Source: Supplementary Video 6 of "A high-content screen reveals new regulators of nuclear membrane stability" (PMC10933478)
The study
The authors build fluorescent reporters and automated image analysis to measure nuclear membrane rupture (loss of the separation between nucleus and cytoplasm in interphase) in cultured human cancer cells, and use siRNAs to test which proteins affect it.

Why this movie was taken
It is part of the live-cell follow-up of CTDNEP1, a protein phosphatase of the nuclear membrane. The cells are human U2OS carrying an shRNA against lamin B1, a background already known to make nuclei rupture-prone. They express 2xRFP-NLS (shown in white), a soluble protein imported into the nucleus; it can leak into the cytoplasm if the nuclear membrane opens and is re-imported once it is closed. Left panel: non-targeting control siRNA (siCTRL). Right panel: siRNA against CTDNEP1 (siCTDNEP1). By the methods, U2OS cells were held in S phase with thymidine; images are single confocal slices every 3 min. Printed clock hh:mm, 00:00 to 00:45; many file frames are repeats. Scale bar 10 µm.

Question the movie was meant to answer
Does the RFP-NLS signal stay confined to the nucleus over time in each condition, and if it changes, when, how far and for how long?

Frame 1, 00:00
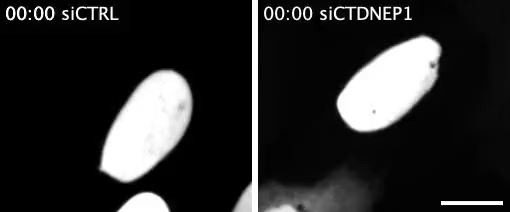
The nuclear envelope separates nucleus from cytoplasm with two membranes, pierced by pores and backed by the lamina. Importins carry 2xRFP-NLS inward through the pores, so its distribution reports both the seal and continuing import. Depleting lamin B1 weakens the lamina; in other work this opens gaps where membrane bulges and tears under cytoskeletal or chromatin pressure, before BAF and ESCRT-III help reseal it. CTDNEP1 is known to activate the lipid phosphatase lipin 1, restraining membrane synthesis at the ER and nuclear envelope; its loss expands the ER in U2OS cells (PMC10690229). The experiment asks whether losing it makes the envelope open more often or stay open longer. Thymidine holds the cells in S phase, which makes mitotic envelope breakdown an unlikely cause of leakage.

Both central nuclei now appear sealed and import-competent: each holds the reporter with almost none in its surrounding cytoplasm, although the saturated display could hide a small leak. The control nucleus is smooth except for a small point at one pole, while the CTDNEP1-depleted nucleus has an uneven, notched end, possibly a weak site. Two neighbours of the depleted cell already carry reporter in their cytoplasm: strongly in the cell below, and very faintly in a cell beyond the notched end, where it stops at a curved cell edge. Both fit an earlier or ongoing rupture, though weak import or recent mitotic exit could also explain them.

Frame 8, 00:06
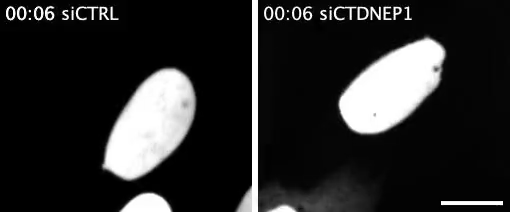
Both central nuclei keep their barrier for these six minutes: neither cytoplasm gains reporter, so any opening is too small or too brief to show at this display range. The notch in the CTDNEP1-depleted nucleus persists and a slight point forms at the same end, yet nothing spills there, so an irregular contour alone does not mean an open membrane. The control nucleus dims a little without any cytoplasmic gain, which fits bleaching or a focus shift better than leakage.

The change is in the two neighbours of the depleted cell. Below it, the cytoplasmic reporter fades step by step and has lost nearly half its excess by 00:06; beyond the notched end, the fainter trace falls almost to background in the same time. This is what cells recovering from rupture would do: once the hole is closed, importins clear the escaped 2xRFP-NLS back into the nucleus over minutes. That makes earlier leaks, now probably resealed, more likely than chronically weak import. Bleaching or focus drift could contribute, and neither cell can confirm the matching nuclear gain: one nucleus is cropped and saturated, the other out of view.

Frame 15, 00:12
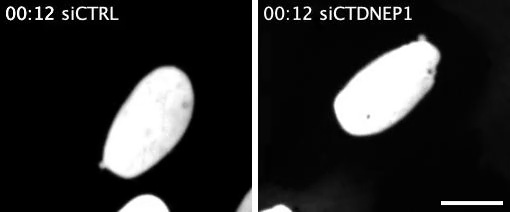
The CTDNEP1-depleted nucleus pushes out a bleb: the slight point at its notched end grows a little by 00:09 and is a small rounded knob of about 1 µm² by 00:12. The reporter fills the knob and the adjacent cytoplasm stays dark, so its membrane still appears to be holding. Probably nuclear pressure is bulging the envelope through a gap in the lamin B1-poor lamina. In other work, such blebs usually form before the first rupture and then mark its site (PMC13761373), making this a likely weak point. The control nucleus also carries a small knob at its pole without leaking, so blebbing is not specific to CTDNEP1 loss and probably reflects the shared lamin B1 depletion.

The cell beyond the notched end leaks again. Its cytoplasm had fallen to background by 00:09, but at 00:12 reporter fills it within one interval, more brightly than at 00:00 and up to a very similar curved edge. The central cell inside that edge stays dark, so the reporter belongs to the neighbour. A clear fall followed by an abrupt return points to a second rupture of the same envelope, although its nucleus is out of view. The lower neighbour keeps clearing, with about three quarters of its initial excess gone, which further supports re-import after resealing.

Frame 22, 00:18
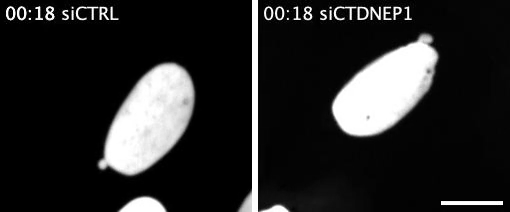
Both central nuclei are herniating further without rupturing. The CTDNEP1-depleted bleb enlarges from about 1 to 3 µm² in six minutes, broadening into a flattened cap by 00:18, while the control's knob rounds up on a narrow neck and reaches about 2 µm². Growth over minutes suggests that nuclear contents are slowly being pushed through a small lamina gap, with the membrane stretching or drawing on the connected ER. CTDNEP1 loss could ease that membrane supply, but blebs growing in both cells point first to the shared lamin B1 depletion.

Each bleb still holds 2xRFP-NLS while the surrounding cytoplasm stays dark, so neither shows a detectable opening. The blebs look dimmer than the nuclear bodies, probably because they fill less of the optical slice. The control nucleus dims at 00:15 and partly recovers at 00:18, again with no cytoplasmic gain, which favours focus drift over bleaching or leakage.

The cell beyond the depleted one clears its second leak quickly: its cytoplasm loses more than half the gained reporter by 00:15 and is almost at background by 00:18, so this opening was probably brief and resealed within minutes. The lower neighbour's cytoplasm is now nearly clear, consistent with continued re-import.

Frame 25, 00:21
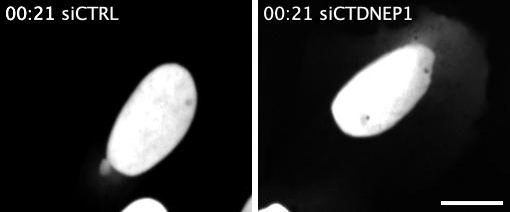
Both central nuclei now rupture at their blebs, turning stable herniations into open leaks within one 3-min interval. The CTDNEP1-depleted nucleus has lost its distinct bleb, and 2xRFP-NLS floods the cytoplasm, brightest beside the former bleb and reaching the cell's curved edge. The bleb probably burst or collapsed once its unsupported membrane tore. Its nuclear end also dims, as expected if reporter drains from there, although the adjoining flank was already somewhat dim and focus may contribute. A soluble protein should soon even out through open cytoplasm, so the steep gradient away from the bleb suggests a very recent or ongoing leak, though cell thickness could add to it.

The control bleb remains but dims, widens and loses its round outline, with a faint haze confined around it: a smaller or just-starting leak. Its nuclear body shows no measurable loss yet. Rupture therefore does not require CTDNEP1 loss; the shared lamin B1 depletion probably suffices. In other work too, most ruptures follow within about 25 min of bleb formation (PMC13761373).

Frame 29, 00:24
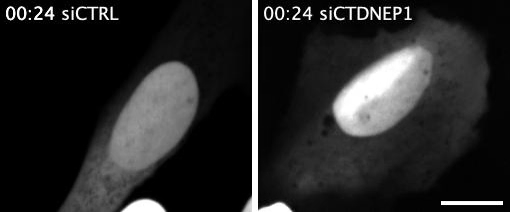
The control nucleus now empties through its ruptured pole: in 3 min it loses at least 45% of its displayed signal while 2xRFP-NLS fills its elongated cytoplasm, about six times brighter beyond the former bleb than beyond the opposite pole. Neighbouring nuclei stay saturated, so this is leakage rather than a focus or illumination change. The faint haze at 00:21 was therefore the start of a large leak, not a minor one. The bleb is no longer distinguishable, probably collapsed or masked by reporter around it. The nucleus stays brighter than the cytoplasm, so mixing is incomplete; import may be opposing the loss.

The CTDNEP1-depleted cell is leaking more deeply too: reporter now reaches the cytoplasm on all sides of the nucleus at about twice the level of 00:21, and the nucleus dims, mainly along one flank, which has dropped by at least 40%. Because soluble reporter mixes quickly inside a nucleus, that asymmetry probably reflects nuclear thickness or tilt. Neither cell shows recovery yet. The depleted nucleus began far into display saturation, so its whole loss cannot be sized and the pair cannot show which nucleus leaked more.

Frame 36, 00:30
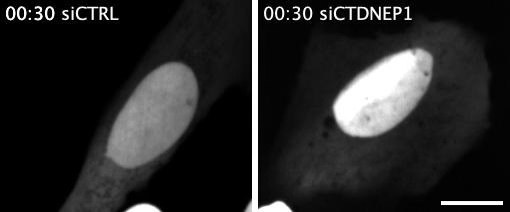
Both cells switch from losing reporter to recovering it in this interval. At 00:27 escape still wins: the control nucleus drops a further 8% or so, the CTDNEP1-depleted nucleus dims very slightly, and total reporter in each visible cytoplasm reaches its peak. By 00:30 the signs reverse, with both nuclei brighter and both cytoplasms lower. Importins must now return 2xRFP-NLS faster than it escapes, probably because the holes have closed or narrowed, within about 9 min of the first visible leak.

The depleted cell turns more sharply, its cytoplasm losing about a quarter of its reporter by 00:30 while the control's loses less than a tenth. A small dark indentation sharpens at its former bleb end, possibly a scar of the collapsed herniation or repair site. In the control, cytoplasm fades beside the ruptured pole but still brightens beyond the opposite pole, so escaped reporter is evening out over minutes, probably because the nucleus nearly plugs this narrow cell. A small point reappears at the control pole, perhaps a bleb remnant. In this pair, CTDNEP1 loss does not visibly delay the start of recovery.

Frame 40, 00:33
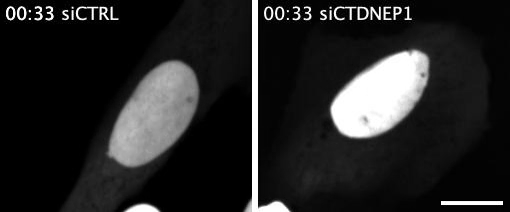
Both cells keep pulling 2xRFP-NLS back into the nucleus, so import is outrunning any remaining leak on each side. In the CTDNEP1-depleted cell, the cytoplasm dims all around to under half its peak while the nucleus refills until only a strip of its dim flank stays below display saturation. That strip probably marks a thinner or tilted edge of the nucleus, since soluble reporter should mix within it. Loss from both compartments would suggest bleaching, but opposite changes favour a closed or nearly closed hole. The indentation at the former bleb end remains but looks smaller, so the contour has not fully relaxed.

In the control, the cytoplasm now fades beyond both poles, to about two thirds of its peak, as the nucleus brightens by about a fifth, which strengthens the case for re-import over simple spreading. Its nucleus remains well below its starting level. It trails the depleted cell by roughly one 3-min interval, too little to mean much between two single cells. The small point persists at its pole without a fresh plume, suggesting a remnant herniation that is not visibly leaking.

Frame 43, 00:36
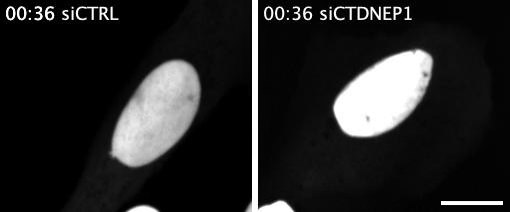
The control nucleus now refills in earnest: it brightens more in these 3 min than over the previous interval, while its cytoplasm darkens beyond both poles to about 40% of its peak. Gain inside matched by loss outside confirms that importins are returning the escaped 2xRFP-NLS, so the envelope is probably closed or nearly so. The faster step would fit a late reseal, after which the nucleus can rebuild the RanGTP gradient that drives import, though focus may add to the brightening. The small point stays at the former rupture pole with no plume, as expected of a sealed remnant.

The CTDNEP1-depleted cell has cleared nearly four fifths of its peak cytoplasmic reporter, about 15 min after its first visible leak. Its nucleus is too saturated to show the remaining gain, and a tiny notch still marks the former bleb end. Both nuclei keep smaller outlines than before rupture, by about 6% in area in the control and 10% in the depleted cell, and the control has a dimple on one flank; rupture may have let them slacken, although a single slice can mimic this. The depleted cell is about one interval ahead, so nothing suggests CTDNEP1 loss slows repair, and two cells cannot show that it speeds it.

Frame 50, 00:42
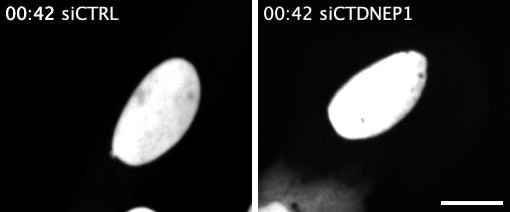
The neighbour below the CTDNEP1-depleted nucleus ruptures, probably for the second time: its cytoplasm, cleared after the leak inferred at the start, abruptly fills with 2xRFP-NLS by 00:39, back to about its 00:00 level. The signal stops at the cell's edge and the adjacent cell gains none, as expected of a leak within one cell. By 00:42 it dims only slightly, so little net re-import has occurred. A repeat would mean that resealing closes the hole without curing the weakness; in other work blebs are lasting sites of repeated rupture (PMC13761373). This is the second neighbour in this field to leak twice, but such a small field cannot show that CTDNEP1 loss causes repeated rupture.

The control nucleus keeps recovering, brightening at both steps to near saturation as its cytoplasm empties to less than a tenth of its peak, about 21 min after its first visible leak. The persistent point at its pole still shows no plume. The CTDNEP1-depleted nucleus has cleared its cytoplasm to near background with no new leak, and its notch is now very shallow. Both central envelopes therefore appear functionally sealed again, having reached a similar degree of clearance by 00:42.

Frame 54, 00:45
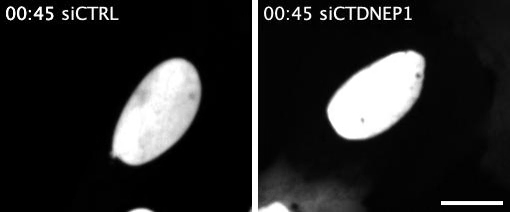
The cell beyond the far edge of the CTDNEP1-depleted cell has probably ruptured for a third time: 2xRFP-NLS appears in its cytoplasm within 3 min and stops at a curved boundary, leaving the central cell's cytoplasm dark. That boundary argues for reporter inside a separate cell rather than a new leak from the recovered nucleus. The same side was lit at 00:00 and again at 00:12, each time clearing over the next minutes, and this episode is the brightest of the three. Repeated leak and re-import is what one unstable envelope would give, with a weak site that outlasts each repair. The source nucleus is out of view, so it remains an inference that all three come from one nucleus. The lower neighbour's cytoplasm dims by nearly a fifth, consistent with early re-import after its own repeat leak.

Both central envelopes still hold their reporter. The control nucleus stays near its 00:42 level, so its refilling has levelled off at this near-saturated display, and its polar point remains without a plume. Both conditions thus show rupture and recovery within tens of minutes. Repeat leaks in two neighbours of the CTDNEP1-depleted cell hint at frequent re-rupture there, but lamin B1 is depleted in all these cells and the few control neighbours are mostly cropped, so the pair cannot assign it to CTDNEP1.

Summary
The nuclear envelope and continuing import keep 2xRFP-NLS in the nucleus. Depleting lamin B1 probably leaves weak spots in the lamina where the membrane can bulge and tear. Both central nuclei held their reporter at first while growing blebs, clear by 00:12 and 2 to 3 µm² at 00:18, that did not visibly leak. Both leaked at 00:21, with the signal outside strongest or confined beside the bleb. The control nucleus lost at least 45% of its displayed signal by 00:24 as its cytoplasm filled; the CTDNEP1-depleted nucleus also dimmed, but display saturation hides how much it lost. Reporter outside peaked at 00:27 in both. Opposite changes inside and outside then showed import overtaking leakage by 00:30 in both cells, with the depleted cell clearing about one 3-min interval ahead. Such recovery implies a closed or nearly closed hole, although the membrane itself is not labelled. Both nuclei kept slightly smaller outlines afterwards. Near the depleted cell, a lower neighbour cleared an early leak and leaked again at 00:39, and a cell beyond the far edge showed reporter at 00:00, 00:12 and 00:45, clearing after each of the first two.

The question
The reporter does not stay confined in either condition. Both central nuclei first leak at 00:21, and the escaped reporter spreads widely through the visible cytoplasm by 00:24. By the same measure, about four fifths of the peak cytoplasmic signal is cleared by about 00:36 with siCTDNEP1 (15 min) and 00:39 with siCTRL (18 min), and over nine tenths by 00:42 in both. The 00:18, 00:24, 00:30, 00:36 and 00:42 frames show this. For these cells the movie answers when and how long clearly, within the 3-min interval; how deep the depleted nucleus leaked is hidden by saturation. It answers the effect of CTDNEP1 only partly: repeat leaks in two neighbours of the depleted cell hint at frequent re-rupture, but one main cell per condition cannot establish frequency, and nothing here shows slower repair.

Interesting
First, blebs grew for at least 6 min before rupture, and the depleted nucleus opened at its bleb end while its notched flank showed no separate leak. Bleb growth may therefore predict rupture better than an irregular contour; in other work most blebs also form before rupture (PMC13761373). I am fairly confident of the sequence, less of the cause. Tracking many blebs with lamin A/C and membrane labels, with or without actomyosin inhibition, would test it.

Second, the lower neighbour probably ruptured twice, with the repeat at 00:39, and the far cell probably three times in 45 min, suggesting that resealing leaves a lasting weak site. Confidence is moderate, because the first ruptures were not seen and the nuclei are cropped or out of view. Longer imaging with cGAS or BAF reporters could show whether the same site reopens, and wider fields of both conditions whether CTDNEP1 matters.

Third, the control nucleus was no brighter at 00:30 than at 00:24, after a dip at 00:27, then refilled faster. This could be a balance of leak and import before a late seal, or slow recovery of the RanGTP gradient. Confidence is low, because focus may contribute. Unsaturated z-stacks with a Ran sensor and an ESCRT-III marker could separate these.

